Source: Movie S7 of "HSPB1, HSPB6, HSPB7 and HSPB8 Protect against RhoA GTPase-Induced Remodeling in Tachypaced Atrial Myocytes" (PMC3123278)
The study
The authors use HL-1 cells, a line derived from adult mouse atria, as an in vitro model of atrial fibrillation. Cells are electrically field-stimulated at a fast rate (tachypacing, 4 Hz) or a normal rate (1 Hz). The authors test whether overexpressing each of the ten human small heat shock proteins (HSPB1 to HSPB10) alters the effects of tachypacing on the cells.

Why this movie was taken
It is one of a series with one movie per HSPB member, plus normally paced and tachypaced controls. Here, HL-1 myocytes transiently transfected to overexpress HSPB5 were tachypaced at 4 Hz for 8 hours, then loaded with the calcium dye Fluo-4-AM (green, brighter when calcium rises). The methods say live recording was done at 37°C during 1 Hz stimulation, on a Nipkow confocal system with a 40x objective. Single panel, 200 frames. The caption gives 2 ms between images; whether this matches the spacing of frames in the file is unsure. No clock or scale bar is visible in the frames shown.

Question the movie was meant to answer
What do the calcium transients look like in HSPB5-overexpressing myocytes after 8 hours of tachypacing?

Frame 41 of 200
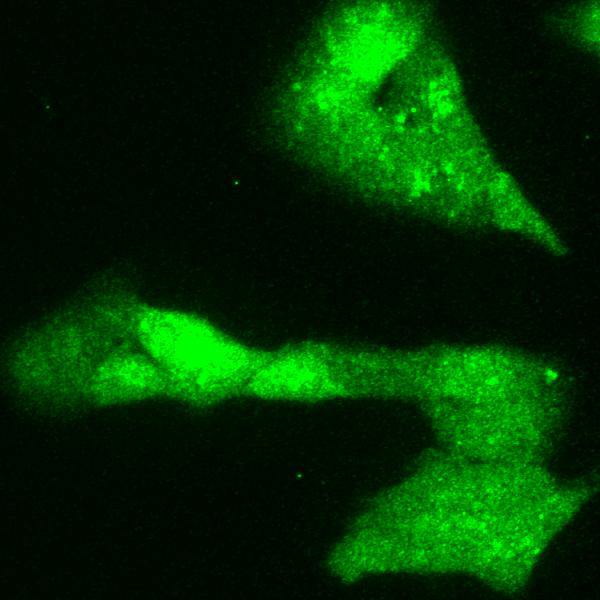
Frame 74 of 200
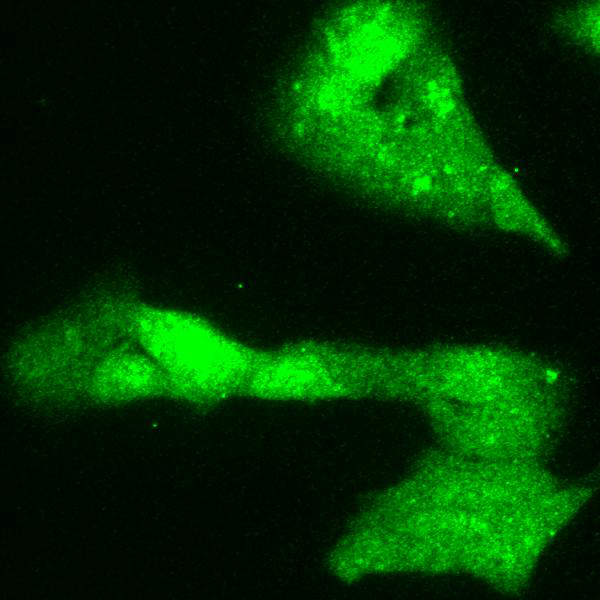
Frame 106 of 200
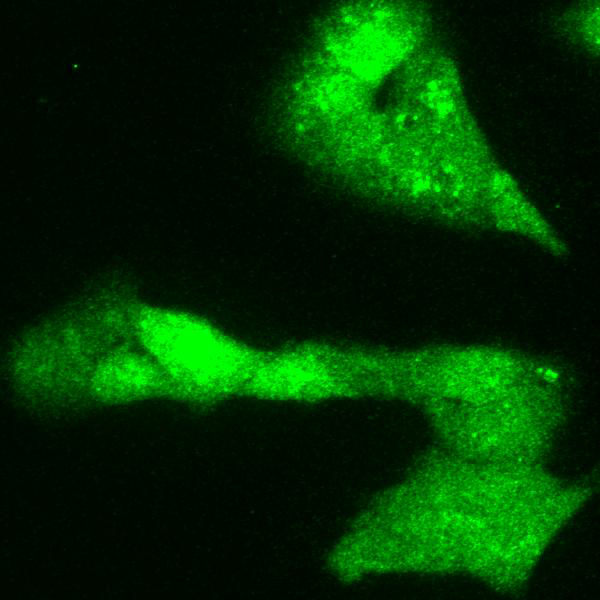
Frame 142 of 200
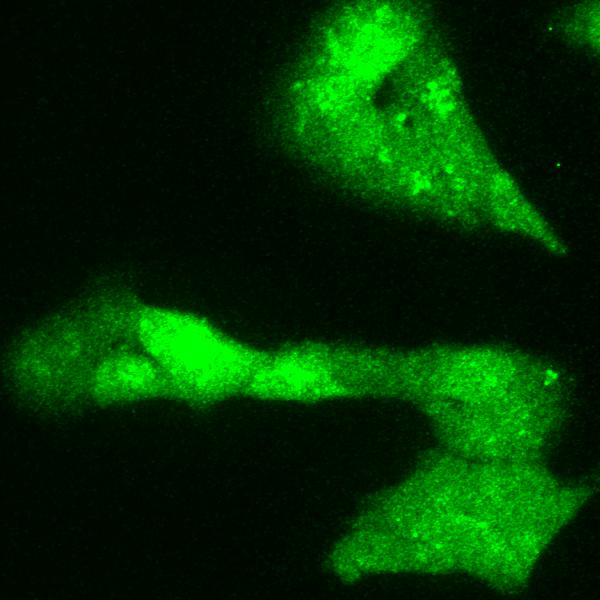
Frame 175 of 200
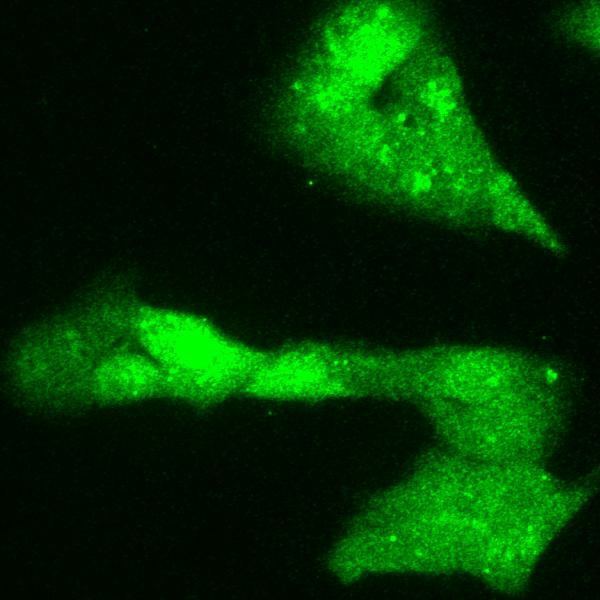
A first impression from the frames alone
One small rounded compartment follows every beat while the cell it touches stays almost silent. The notes record one-frame rises of about a tenth at frames 26, 56, 86, 116, 146 and 176, with recovery over 15 to 20 frames and no missed beat. The body of the lower broad cell changes by only one to two per cent. A faint curved outline appears at this place in some close-ups, for example frames 35 and 126, which supports a small separate cell overlapping or abutting the broad one. If it is separate, release was preserved in one cell and lost in its neighbour, and calcium release did not follow across the contact. If it is part of the same cell, release has become confined to one region, which would be the more unusual result. Whether it carries extra HSPB5 is unknown.

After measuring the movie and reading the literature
One end of a quiet heart cell beats
In one movie of fast-paced heart-derived cells, a small region at the end of one broad cell brightens with calcium on all six beats after the first 25 frames while the broad cell's body hardly changes, but the movie cannot show whether that region is a part of the cell or a small separate neighbour.

The decisive question, whether the beating lobe is part of the broad cell or a separate small cell, cannot be settled from this movie. There is no membrane marker, and the one available test, border shape, proved non-diagnostic.

What is seen is solid. After removing a 4-frame illumination flicker, a lobe at the left end of the lower broad cell brightens in a single frame on 6 of 6 beats, by about 11-15%, and recovers over about 15 frames. The body of the broad cell changes by 0.5%. Six of nine cell regions and the empty background do not follow the beat. Motion is under a fifth of a pixel and the lobe is not clipped. The lobe is not wholly alone: the right tip of the same cell (5.3%) and the right rim of the cell above (3.5%) also respond on 6 of 6 beats.

The shape evidence points both ways. Along the main axis the signal fades smoothly, better fitted by a 29-pixel exponential than by a sharp step, and it is more prolonged 22-38 pixels in than at the tip. That would fit spread within one cytoplasm. But toward the upper flank it stops within about 16 pixels while resting brightness stays level, and no late signal reaches 100-130 pixels. Most important, visibly separate cells in the HSPB3 movie show the same graded tail across their borders. I therefore withdraw the inference that a smooth decay means one cell. A small adjoining cell is now slightly ahead (45%) of a local response within one cell (40%).

In the five other movies opened, the exact pattern was clear in none; unequal neighbouring regions were clear in one, HSPB3. The normally paced and HSPB1 movies show large transients in most cells, the tachypaced control smaller but widespread ones, and HSPB4 almost none.

The paper reports HSPB5 as non-protective, with one trace and a mean near 1.55. None of the text read or the six figures opened addresses where calcium rises. The nearest opened work is calcium silencing in rapidly paced atrial cells and end-only responses in inexcitable muscle fibres. If two cells are involved, unequal neighbours are already described (abstract).

Mechanism, the role of the pulse and any role of HSPB5 are untested. The claim covers one lobe in one movie.

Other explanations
1. One cell with a local, non-propagating response at one end (0.40). For: smooth fall along the main axis and a more prolonged signal at 22-38 px than at the tip; other margins of the same cell respond; equally dim margins of the cell (resting 70-74) give only 1.2-1.7%, so thinness alone is not the cause. Against: abrupt stop toward the flank; no late signal at 100-130 px; known two-cell borders give similar tails.
2. Out-of-focus active cell under or over this spot (0.10). Against: background flat, signal follows the lobe outline.
3. Motion, flicker, focus or splice artefact (0.03 or less). Against: controls in checks.
Modifiers, not exclusive: direct field effect at cell ends as the trigger (about 0.3; responding sites at left and right margins fit a two-pole pulse, but the left end of the left chain gives 0.1%). Fluo-4 saturation hiding a transient in the body (about 0.15; detector clipping is excluded, dye saturation is not; the dim silent flank argues against).

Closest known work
Nearest opened: PMC8063103, a model of 'calcium silencing', citing Greiser 2014 (not opened, not returned): rapidly paced rabbit atrial cells lose inward calcium propagation. Same: atrial, fast pacing, edge signal with silent interior. Differs: loss of periphery-to-centre propagation after 5 days, not one end after 8 hours.
PMC4743112 (opened): skeletal fibres with failed excitability show stimulus-locked calcium only at their ends. Same: end-restricted response. Differs: skeletal muscle, polarity tested.
PMC8588460 (opened): polar, asymmetric calcium uptake in pulsed H9c2 cells. Differs: electroporation-strength pulses.
PMC4290493 (abstract only): unequal transients between adjacent mouse myocytes; this covers the two-cell reading.
PMC3123278 (opened): average loss only.
Left as new: only an example in tachypaced HL-1 cells of a one-ended region still responding 6/6 beside a near-silent body; its mechanism is open.

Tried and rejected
Flicker: real, 4-frame cycle, removed. Motion, clipping, and beat-locked change in background or unrelated cells: absent. General thin-edge effect: rejected within this cell; across movies dF/F varies inconsistently with distance to the edge (S1 falls inward, S2 rises). My first argument that a smooth decay favours one cytoplasm: withdrawn after calibration on visible cell borders in S5, which also give graded tails. The top-right cell has slow rises near frames 60 and 180, not locked to each beat; not pursued. HSPB5 effect: one movie, no marker, not testable.

